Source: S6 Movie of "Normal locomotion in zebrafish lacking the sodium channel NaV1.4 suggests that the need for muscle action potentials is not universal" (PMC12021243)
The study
The authors used CRISPR-Cas9 to make zebrafish with frameshift mutations in both scn4aa and scn4ab, the two genes that together encode the muscle voltage-gated sodium channel NaV1.4 (double knockout, NaVDKO). They test what this channel contributes to muscle excitation and swimming.

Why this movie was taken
It looks at trunk muscle in a living 4-dpf NaVDKO embryo; a separate movie shows a wild-type embryo. The calcium indicator GCaMP7a is expressed transiently from an injected plasmid under the fast-muscle mylz2 promoter, with ectopic expression in some slow fibres. The embryo was treated with BTS (described as the anaesthetic), mounted in agarose, and given NMDA to induce spontaneous activity. Confocal imaging, 5x objective, single panel of 64 x 64 pixels, one scan every 41 ms by the methods; 500 frames, so about 20 s if played at that interval. Intensity is shown in false colour ("fire" look-up table: dark/blue low, towards yellow/white high); higher GCaMP fluorescence means higher intracellular calcium. No clock, scale bar or labels are visible in the two frames seen.

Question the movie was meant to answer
Does calcium in the trunk muscle fibres of this mutant change over time, and if so when, where and how?

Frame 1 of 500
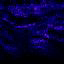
The trunk muscle appears to be near rest, with low GCaMP7a signal throughout and no fibre strongly lit. Faint elongated streaks probably mark individual fibres or small groups of them within the myotomes, while the dark areas between them fit mosaic expression from the injected plasmid. A single frame cannot separate indicator level from calcium, so a somewhat brighter streak may simply hold more GCaMP7a. At this resolution, fast and ectopically labelled slow fibres cannot be told apart.

Normally, spinal motor neurons release acetylcholine onto a fibre, and the endplate depolarisation opens NaV1.4. In fast fibres, the resulting action potential spreads along the membrane and into the T-tubules, where CaV1.1 triggers RyR1 to release calcium from the sarcoplasmic reticulum. This mutant should lack functional NaV1.4. NMDA drives the spinal locomotor circuits upstream, and BTS, known from other work to inhibit fast-muscle myosin, should suppress contraction downstream of calcium.

The experiment therefore asks whether synaptic depolarisation alone can still trigger release. This is plausible because zebrafish fibres receive many synapses along their length, so endplate potentials might reach the CaV1.1 threshold without a propagating spike. Slow fibres, reported to rely little on sodium spikes, might respond even if fast fibres do not.

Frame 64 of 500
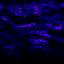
The trunk muscle stays near rest over these roughly 2.6 s: no fibre shows a sustained calcium rise. The same faint fibres remain visible in the same places, and their small brightness changes are no larger than frame-to-frame flicker and compression noise. That persistence supports reading the streaks as baseline GCaMP7a fluorescence in expressing fibres, rather than fibres caught during calcium release.

This quiet does not yet show that the loss of NaV1.4 blocks excitation. NMDA-driven locomotor activity often comes in episodes, so the motor neurons may simply be silent here. Alternatively, they may be firing but producing endplate potentials too small to engage CaV1.1 and RyR1, or calcium rises too small or brief for this indicator and sampling. The fibres also hold their position, so there is no sign of strong contraction, though BTS and the agarose would limit movement anyway.

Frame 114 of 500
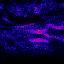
The mutant muscle can still raise its calcium: after about 2 s more of quiet, several fibres brighten together within a single scan, about 40 ms, at 4.6 s into the recording. Two fibres or small fibre groups respond most, with weaker rises in the muscle around them and in what looks like the neighbouring myotome. The oblique fibre just above and the patches further up are still near baseline, but each scan is drawn line by line from that side, so release probably began after those lines were recorded. Their quiet does not yet show a lag.

The shared onset suggests a common volley from motor neurons, making silent motor drive a likely explanation for the earlier quiet. Endplate depolarisation probably engages CaV1.1 and RyR1 without NaV1.4. The lower fibre lights along most of its visible length, as expected if many synapses depolarise it at once, though one scan cannot exclude spread. Slow-fibre identity remains possible; another sodium channel seems less likely, because adult fast fibres of a separate double mutant had no remaining inward current (PMC12604801). The fibres show no clear shortening, consistent with BTS acting downstream of calcium.

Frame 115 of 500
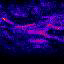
The first calcium release now shows in many more fibres, in the scan about 40 ms later. The oblique fibre just above the first responders has brightened along most of its length, an oblique fibre on the far side has gone from faint to the brightest in view, and the neighbouring myotome has gained a broad rise. The nearest patch further up brightens a little too; the more distant patches do not.

The newly lit muscle lies on the scan lines recorded before the release reached the detector last time, while the first responders hardly rise further. The two scans therefore probably show one nearly simultaneous release cut in two by the line-by-line scan, rather than fibres joining late or a wave passing through the muscle. That strengthens the case for one shared motor volley, with each fibre's calcium rising through its own synaptic input.

The far fibre is brightest toward one end, but it was brightest toward that end at rest as well. Indicator amount or focus can explain most of this without release confined to that end.

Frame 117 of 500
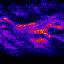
A second calcium release adds to the first: after a brief pause, the fibres already active brighten sharply within about 40 ms, roughly 0.12 s after the first onset. Both first-responding fibres climb well above their earlier level. The oblique fibre above them and those in the neighbouring myotome rise too, and a weak, broad signal strengthens in muscle on the far side, below the bright oblique fibre.

A pause and then a joint rise fits a second motor volley adding release before calcium is cleared. The spacing would suit slow swim cycles, as NMDA-induced fictive swimming in larvae tends to run below 20 Hz (PMC8966775). The weak broad signal probably comes from dimly expressing or out-of-focus fibres.

The patches further up have not risen again, but they lie on lines scanned early in each frame, so they may simply have been recorded before this release. Recruitment cannot yet be called regional. The fibres do not visibly shorten.

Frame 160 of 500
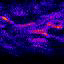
The mutant muscle releases calcium repeatedly, not in one climb. A third sharp rise comes at about 4.9 s, only 0.2 s after the first. Calcium then falls for about 0.4 s before jumping again at about 5.3 s and 5.6 s, when signal in most fibres peaks. The whole active area takes part, and the nearest patch further up brightens to more than three times its resting level. This staircase fits separate motor volleys, each triggering CaV1.1 and RyR1 before the previous calcium has cleared.

A smaller release at about 6.2 s is selective. The far oblique fibre brightens strongly, with the upper first responder and the nearest patch, while the fibre above the first responders, the lower first responder and the horizontal fibres of the neighbouring myotome keep falling. A smaller set of motor neurons probably fired.

That extra input explains why the far oblique fibre is still bright now while the fibre above the first responders has faded, without needing slower clearance. Otherwise fibres decline together, with roughly half the signal left 0.4 to 0.5 s after each rise; SERCA uptake and GCaMP7a unbinding probably both set that pace. The fibres still show no clear shortening.

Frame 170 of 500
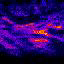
The muscle launches another calcium release before the last has fully cleared, so these fibres can be re-excited without NaV1.4. Calcium drifts down until about 6.9 s, then jumps within a single scan, roughly 2.3 s after the first onset. The main fibres of the central myotome nearly double in brightness, the horizontal fibres of the neighbouring myotome rise more modestly, and muscle on the far side, below the oblique fibre, lights as broad oblique bands.

This abrupt, shared start suggests a new motor volley, with enough calcium left in the sarcoplasmic reticulum for RyR1 to release again. The bands fit the idea of dimly expressing fibres.

The far oblique fibre, the broad area of the neighbouring myotome and the patches further up show no clear rise yet. As at the first onset, all of these lie on lines scanned earlier in the frame, so they were probably recorded before the release. Their quiet is not evidence that different motor units are firing or that the far fibre is still recovering.

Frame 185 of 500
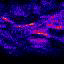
The release at about 6.9 s turns out to involve nearly all the active muscle, and then it fades. In the next scan, about 40 ms later, the far oblique fibre, the one above the first responders, the broad area of the neighbouring myotome and the nearest patch further up all brighten strongly. These are the parts scanned before the release in the previous frame, so recruitment looks nearly simultaneous rather than staggered.

Most fibres then decline together from about 7.0 s, and roughly half of the signal remains by 7.5 s. The rise was complete within two scans, and no further step follows it. A single motor volley, or a few too close together to separate here, is therefore enough to engage CaV1.1 and RyR1 widely. The earlier episode was longer because several such releases followed one another.

SERCA is probably refilling the sarcoplasmic reticulum, with GCaMP7a unbinding shaping the fall as well. The far-side bands, the oblique fibres and the neighbouring myotome all follow much the same time course.

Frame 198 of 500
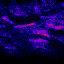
The muscle continues to recover, with no new release by about 8.1 s. The far oblique fibre, the central fibres and the broad area of the neighbouring myotome all dim together, each losing roughly 40 to 45% of its remaining excess since about 7.6 s, and several stay above rest. Release took no more than about 80 ms, but this fall has lasted about 1 s. That asymmetry fits silent motor drive, with SERCA uptake and slow GCaMP7a unbinding setting the pace.

The far oblique fibre is now dimmer than the one above the first responders, whereas after the first burst it stayed brighter. The difference comes from input rather than clearance: the far fibre received an extra release at about 6.2 s that the other fibre did not share, and here, without one, the two fall at nearly the same rate.

The upper first responder is brighter toward one end, but it has that gradient at rest too, so no local calcium store needs to be invoked. The fibres still show no clear shortening.

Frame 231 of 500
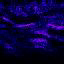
The muscle is recovering without interruption, with no new release between about 8.1 and 9.5 s. Calcium signal falls slowly towards rest in all the active fibres, most of them losing about half to two thirds of their remaining excess. The far oblique fibre and the one above the first responders decline in parallel rather than one after the other. The horizontal fibres of the neighbouring myotome remain the brightest, but they were also the brightest at rest, so this partly reflects GCaMP7a amount. The broad signal above them has mostly gone, and the nearest patch further up is back at its resting level.

This tail has lasted over 2 s since the release at 6.9 s, longer than fast fibres would be expected to need to clear calcium. Slow GCaMP7a unbinding probably sets much of the pace, with residual calcium or weak motor input adding to it. The brighter end of the upper first responder fades along with the rest of that fibre, so it marks no lasting calcium store. The quiet gap supports episodic motor drive rather than sustained calcium leak.

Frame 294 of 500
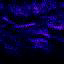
The muscle keeps settling towards rest, with no new calcium release between about 9.5 and 12.0 s. The small excess left in each fibre roughly halves again. The horizontal fibres of the neighbouring myotome and the two first-responding fibres lose the most in absolute terms, while the far oblique fibre and the one above the first responders lose a similar fraction from a lower level. With the motor drive apparently silent, SERCA is probably finishing the return of calcium to the sarcoplasmic reticulum.

What remains is only a few per cent of the earlier rise and increasingly resembles the streaks seen at the start, so differences between fibres now mostly reflect GCaMP7a amount. Slow indicator unbinding alone seems a weaker explanation for a tail now about 5 s past the last release. Slight residual calcium, weak synaptic input or compression carry-over could each contribute. Bleaching is not evident, because the fibres sit slightly above their starting level. This pause outlasts the gaps between the earlier releases, which fits irregular episodes of NMDA-driven activity, but only another release would show that the fibres remain excitable.

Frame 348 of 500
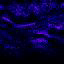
The muscle releases calcium again after more than 6 s of quiet, but weakly and in few fibres. At about 13.3 s, within a single scan, the far oblique fibre brightens to nearly three times its resting level along its length. The upper first responder rises modestly, and so does the nearest patch further up a scan later. The lower first responder and the broad area of the neighbouring myotome barely change, and the fibre above the first responders and the horizontal fibres do not rise, which argues against a general brightness change. At least some fibres therefore remain excitable without NaV1.4.

The same fibres stood out in the small release at about 6.2 s. A particular group of motor neurons probably drives them together, perhaps one active in the weakest drive; shared slow-fibre identity is another possibility. The far fibre is again brightest toward one end, as it is at rest, which points to indicator amount or focus.

That fibre loses about half its rise within 0.4 s, much as after the larger releases. Its fall therefore gives no reason to think that clearance or indicator unbinding differs here.

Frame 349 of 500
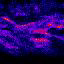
The muscle fires a broad, synchronous calcium release: within a single scan, about 40 ms at 14.3 s, fibres across the whole active area brighten together. The far oblique fibre, the fibre above the first responders, both central fibres and the neighbouring myotome all jump, along with the broad far-side bands. The nearest patch further up rises as well, while the more distant patches hardly change, which argues against a general brightness shift.

A strong motor volley probably recruited many motor neurons at once, depolarising enough endplates to engage CaV1.1 and RyR1 without NaV1.4. Fibres that stayed quiet in the weak release at 13.3 s respond now, so they were probably not driven then, rather than exhausted. This volley seems to have fallen near the start of a scan, so nearly all fibres are caught in one frame; earlier releases looked split only because they fell mid-scan. Central fibres light along most of their visible length, as expected from distributed synapses, although one scan cannot exclude a fast spike. No clear shortening accompanies this rise.

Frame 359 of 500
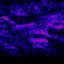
The muscle clears about half of this release within 0.4 s, at much the same relative pace as after the earlier broad releases. No further step rise follows, which fits a very short motor burst of one volley or a few too close to separate. In the scan just after the onset, the broad area of the neighbouring myotome and the nearest patch further up still gain signal. They lie on lines scanned early in the frame, so this is probably the rest of the same release rather than later recruitment.

From about 14.4 s the far oblique fibre, the far-side bands and the neighbouring myotome fall together, and no repeatable order of recovery stands out.

SERCA, helped by parvalbumin, is probably removing calcium while GCaMP7a unbinding shapes the fall. Because the relative decay resembles that after longer episodes, this fall gives no sign that clearance depends strongly on how much calcium was released. The first responders and neighbouring fibres remain above rest, and no fibre clearly shortens.

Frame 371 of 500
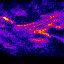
The muscle launches another broad, intense calcium release. Calcium first keeps falling until about 15.1 s, leaving roughly a third of the previous rise in most fibres. Then a modest rise across the whole active area is followed, in the next scan, by a much larger one: the far oblique fibre, the fibre above the first responders, both central fibres and the neighbouring myotome all brighten strongly. Dim far-side muscle and the nearest patch further up also rise, while the more distant patches and the area outside the trunk do not, so illumination did not simply increase.

This onset comes about 0.9 s after the last, and the sarcoplasmic reticulum still holds ample calcium. A rise in two unequal parts suggests more endplates, or stronger depolarisation, engaging CaV1.1 and RyR1 as the motor drive builds; residual calcium or indicator still partly bound could add to the signal.

The far fibre is again brightest at the same end, as it is at rest, which favours indicator distribution or focus. Two scans cannot exclude a fast spike. No fibre clearly shortens, consistent with BTS.

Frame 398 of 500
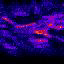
The muscle adds two more calcium releases to the one at about 15.15 s, reaching its largest response, and then clears much of it. After brief dips, calcium jumps again at about 15.3 s and 15.5 s, filling the broad area of the neighbouring myotome and the muscle between the central fibres. The nearest patch further up brightens clearly with each, to about four times its resting level.

Steps 0.12 to 0.18 s apart suggest successive motor volleys adding RyR1 release faster than the signal can fall, probably at a slow swim rhythm. The same fibres show rises of very different size across the recording, as graded endplate depolarisation would predict, although differing numbers of volleys within one scan could do the same.

Decline starts at once, by about 15.6 s, with 50 to 65% of the rise left after 0.4 s. The far-side bands and the far oblique fibre fall at similar rates, although the far fibre's brightest part sits near the top of the display range. By 16.3 s a third to a half of the signal remains. No fibre clearly shortens even at this peak, consistent with BTS blocking force downstream of calcium.

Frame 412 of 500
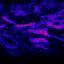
The muscle keeps clearing its largest calcium response, with no new release between about 16.3 and 16.9 s. All the active fibres dim together, each keeping roughly 50 to 65% of the excess it had at 16.3 s. The far oblique fibre falls slightly faster and the lower first responder slightly slower.

About 1.4 s after the peak several fibres remain above rest. That is a long tail in absolute terms, but it follows from a high starting point: the relative rate of fall is close to that after the brief release at 14.3 s. The movie therefore gives little reason to think that clearance slows with calcium load, as it might if parvalbumin filled during repeated volleys. SERCA uptake and GCaMP7a unbinding together could give this shared time course.

The upper first responder is again brighter toward one end, as it is at rest. A faint oblique streak continues from that end into the neighbouring muscle, so this may be a single oblique fibre or adjoining fibres. Video compression draws block edges here, so the apparent boundary between them may not be a myotome boundary.

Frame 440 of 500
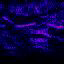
The muscle goes on clearing its largest calcium response, with no new release between about 16.9 and 18.0 s. The broad area of the neighbouring myotome, the central fibres, the fibre above them and the far oblique fibre each lose roughly half or a little more of their remaining excess, with some flicker, and the nearest patch further up returns almost to rest. The tail now extends about 2.5 s past the peak, as after the release at 6.9 s. That fits SERCA returning calcium to the sarcoplasmic reticulum once motor drive has stopped, with slow GCaMP7a unbinding and perhaps weak residual input contributing.

The upper first responder keeps its bright end until about 17.8 s, then looks more even along its length. Because a milder gradient in the same direction is present at rest, the change may be local calcium clearing slightly later there, or only flicker and compression. A horizontal fibre of the neighbouring myotome is again the brightest left; it was also among the brightest at rest, which points to GCaMP7a amount more than slow clearance.

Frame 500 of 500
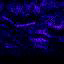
The muscle ends the recording settling towards rest, with no new calcium release between about 18.0 and 20.5 s. The oblique fibres, the upper first responder and the broad area of the neighbouring myotome each lose more than half of their small remaining excess. The bright horizontal fibre of the neighbouring myotome comes back close to its starting level, so its brightness combined lingering signal with a high resting level. The lower first responder falls least and stays about 40% above its start. Bleaching does not explain these falls, since most fibres end slightly above their starting level.

Over about 20 s, this mutant muscle produced some twelve step-like calcium rises, ten broad and two restricted to a few fibres, in two clusters separated by quiet. That pattern fits episodic motor neuron volleys, with endplate depolarisation engaging CaV1.1 and RyR1 without NaV1.4. The movie measures neither voltage nor fibre type, so another source of inward current or a slow-fibre contribution remains possible. It also cannot show whether the responses are as large as in wild type.

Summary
Normally, acetylcholine depolarises the endplates, NaV1.4 fires the muscle action potential, and CaV1.1 then triggers RyR1 to release calcium. This muscle should lack functional NaV1.4, yet it releases calcium repeatedly. After about 4.6 s near rest, calcium jumps at about 4.65, 4.8, 4.9, 5.3 and 5.6 s, building a staircase. A selective release follows at 6.2 s and a broad one at 6.9 s. After slow decline and quiet, a weak, selective release comes at 13.3 s, then broad ones at 14.3, 15.15, 15.3 and 15.5 s. Calcium then falls towards rest until the end, about 20.5 s.

The shared onsets suggest NMDA-driven motor volleys. Endplate depolarisation, delivered by many synapses along each fibre, probably engages CaV1.1 directly, and SERCA then returns calcium to the sarcoplasmic reticulum. In adult fast fibres of another double mutant, endplates lie close together and no other inward current replaces the lost one (PMC12604801). No fibre clearly shortens, consistent with BTS blocking myosin downstream.

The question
Yes: calcium rises and falls in about twelve steps, in two clusters (about 4.6–7.0 s and 13.3–15.5 s). Frame 1 shows rest, frames 114–117 the first two steps, 160 the decline after the next ones, 170 the release at 6.9 s, 349 the one at 14.3 s, 371 the start of the largest response, and 231 and 500 recovery; frame 348 falls after the weak release. The central fibres, the far-side fibres and the neighbouring muscle respond most; the nearest patch further up responds too, and the most distant patches barely do. Each broad rise is complete within one or two scans (40–80 ms). Apparent lags between fibres at onset mostly come from the line-by-line scan. Recovery takes about 0.4–0.6 s to halve and over 2 s to near completion.

The movie clearly shows that calcium changes, but only partly how. It does not identify the trigger or fibre type or resolve spread along a fibre, and compression block edges make the myotome boundaries uncertain. The companion wild-type movie shows similar abrupt steps and, at the same scan interval, a similar decay (about 0.7 s time constant), but with one embryo each and different expression, size cannot be compared.

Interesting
1. The weak releases at 6.2 and 13.3 s involve the same few fibres: the far oblique fibre, the upper first responder and the nearest patch. They may share motor neurons active at weak drive, or be slow fibres, which lack action potentials in zebrafish (PMC4644285). I am fairly sure of the pattern, from only two events. Fibre-type markers and paired motor neuron recording would test it.

2. Broad releases of different size fall at a similar relative rate, with about 45 to 70% left after 0.4 s. Longer tails after larger responses mainly reflect a higher start. GCaMP7a unbinding may set this pace as much as SERCA does. A faster indicator, and partial SERCA inhibition, would separate them.

3. The same fibre shows steps of very different size. Graded endplate potentials could set calcium release, although several volleys within one scan, or indicator nonlinearity, could too. The variation is clear; its cause is uncertain. Muscle voltage recording with faster calcium imaging would separate these.

